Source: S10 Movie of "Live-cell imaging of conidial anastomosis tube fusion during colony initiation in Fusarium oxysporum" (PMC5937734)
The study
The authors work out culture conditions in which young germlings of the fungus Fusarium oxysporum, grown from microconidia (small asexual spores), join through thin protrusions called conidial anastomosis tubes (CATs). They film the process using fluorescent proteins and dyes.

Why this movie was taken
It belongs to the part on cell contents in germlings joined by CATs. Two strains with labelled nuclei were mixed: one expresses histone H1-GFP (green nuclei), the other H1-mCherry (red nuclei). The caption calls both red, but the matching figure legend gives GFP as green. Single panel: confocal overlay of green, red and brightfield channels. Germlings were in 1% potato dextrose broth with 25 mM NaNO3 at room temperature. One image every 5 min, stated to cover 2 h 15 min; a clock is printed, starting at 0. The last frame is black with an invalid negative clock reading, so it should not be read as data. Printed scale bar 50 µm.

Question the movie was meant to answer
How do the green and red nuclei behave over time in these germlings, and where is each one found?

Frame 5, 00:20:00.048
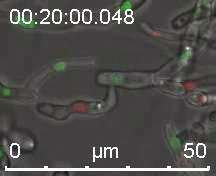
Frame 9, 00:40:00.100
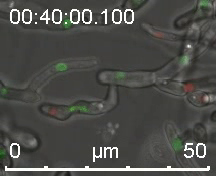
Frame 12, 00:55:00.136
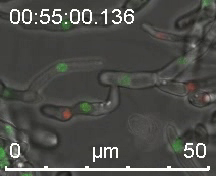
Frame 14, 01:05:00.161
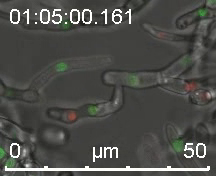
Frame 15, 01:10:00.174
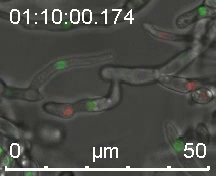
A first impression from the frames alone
Resident nucleus dims, shrinks and is displaced in step with the partner's apparent mitosis, possibly a mitosis shared across the bridge. Seen: the large H1-mCherry nucleus dims at 35 min, in the same image where the partner's H1-GFP chromatin forms two masses. At 40 min it is small, dim and about 6 µm nearer the far end. It is bright again by 45 min but covers less than half its former area for the rest of the movie. The dimming comes before any H1-GFP body is visible in the germling, so simple crowding by the newcomer does not explain its start. Inference: once the pore opens, mitotic regulators may reach the resident, causing a shared mitosis or a mitosis-like compaction. A second mCherry daughter is not seen; it could be out of focus, degraded, or partly merged into the newcomer, which carries weak mCherry from 40 min. Pressure or flow ahead of the newcomer, or a focus change, are simpler alternatives.

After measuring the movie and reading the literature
Host nucleus fades, shrinks and shifts during fusion
In the one fused pair filmed, as a nucleus in the neighbouring cell divides and one daughter crosses the bridge, the nucleus already in the receiving cell fades for about ten minutes, moves about 6 µm, and comes back bright but less than half as large; whether it also divided cannot be told.

Limits first. This is one event in one fused pair, filmed in what appears to be one plane every 5 min. There is no z-stack, spindle or envelope marker and no second pair, so the cause is untested. The one available test of a shared mitosis, a search for a second red nucleus, found none.

When two germlings of Fusarium oxysporum join, one nucleus may divide and send a daughter through the bridge. The first reader noticed that the host's own red nucleus also changes, and that is correct. Between 30 and 35 min the H1-mCherry nucleus loses 74% of its red signal and its area falls from 11.2 to 4.6 µm². At 40 min it lies 6.1 µm nearer the far end; at 45 min it is bright again, but its area stays at 4.6-5.3 µm² for the next half hour. No control mCherry step is as large (0 of 71), and 3 of 3 measurable control mCherry nuclei stay at 0.89-1.09 per step at that time. The dimming shares a frame with the donor's two GFP masses and precedes any GFP body in the host. Fig 15B-D shows the same thing.

The nuclei also come to share labelled histone. The newcomer carries red in 20 of 20 frames, against 0 of 133 control GFP measurements as high. The host nucleus gains green and the donor gains red more slowly, clear of control noise only later. A known precedent is Aspergillus nidulans.

Some measurements cut against a simple story. The host nucleus was already shrinking over frames 1-5, and it halves again at frames 22-23 with no division seen. The donor nucleus leaves the plane and returns in frames 15-21, and one control GFP nucleus drops to 0.11 in a step, so local focus loss is realistic. The green pair gains about threefold across its own division, so a halved red signal does not show division.

I favour a local response, meaning displacement and a smaller profile with H1 sharing (55%), over shared mitosis (20%), focus or orientation alone (20%) and degradation (5%). In Verticillium, transfer followed division of one of the two nuclei, and H1 stays on DNA in Magnaporthe mitosis.

The source paper prints the frames but comments only on green mitosis, migration and the red nucleus not being degraded. S9 shows cytoplasm mixing within about a minute, so shared regulators are possible, not shown. What remains new is narrow: the timed dimming, lasting small size and move of one resident nucleus.

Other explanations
1. Shared mitosis across the bridge, about 20% (1 of 1 event compatible, 0 of 1 demonstrated). For: same frame as donor division; area and single-plane signal about halve and peak returns, as for one daughter; mCherry in the newcomer rises within two intervals then plateaus. Against: no second mCherry nucleus; no red masses or plate; no rise in diffuse red in bridge or far end at frame 8 (though compression may hide weak signal). Verticillium migration always followed division of one of the two nuclei; Colletotrichum mitosis is not necessarily in both fused cells; H1 stays on DNA in Magnaporthe mitosis.
2. Focus or orientation change alone, about 20%. For: single plane. The donor nucleus itself fades out of view in frames 15-20 and returns, and one control GFP nucleus drops to 0.11 in one step (1 of 118), so a nucleus can leave the plane while the field does not. Steady brightfield focus therefore does not exclude it. Against: lasting small size and the sideways move.
3. Start of resident degradation, about 5%. For: late fade, peak 73 to 23 against 57 to 39 in the control. Against: full brightness at 45-60 min.
4. Stage drift, bleaching or compression as the whole cause: excluded by controls and by Fig 15.

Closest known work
Nearest: PMC6095493 (opened; Aspergillus nidulans). H1-GFP/H1-RFP exchange between nuclei after hyphal fusion, one case coinciding with mitosis in an adjacent compartment; it cites the source paper's colour mixing. Same: H1 sharing around a mitosis. Differs: stochastic and non-reciprocal, in mycelium.
PMC8139932 (opened; Verticillium dahliae): translocation in 34 of 85 anastomoses, always after division of one of the two nuclei. Same: division then migration through a CAT. Differs: no transient resident dimming in the passages read.
PMC3271119 (opened; Colletotrichum): mitosis typically follows CAT fusion, not necessarily in both cells; mixed-colour nuclei hours later.
PMC6115875 (opened; Magnaporthe): H1-tdTomato stays on DNA through mitosis.
Ruiz-Roldán et al. 2010 (F. oxysporum, reference 19) was not found and not opened; it may show similar frames.
Left as new: in one F. oxysporum CAT pair, the resident's timed dimming, lasting smaller size and move, with newcomer H1 mixing within 5-10 min.

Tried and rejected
Global drift or illumination change (absent). Bleaching (brightness returns). Compression (Fig 15 shows the same). Search for a second mCherry body or diffuse red (only weak one-frame maxima of about 3 against 15-34). Halved single-plane red as proof of division: rejected, because the green pair gains about threefold across its own division (1828 at frame 7, about 6026 summed at frame 9). Steady brightfield focus as proof against focus loss: rejected, see rival 2. Early green in the resident (frames 10-14): inside control noise, not claimed. A check ratios for the tip mCherry nucleus reached -0.25 from loose masks around a dim object; a check replaced these with per-object masks. Donor ratios while out of focus (frames 15-22) discarded.

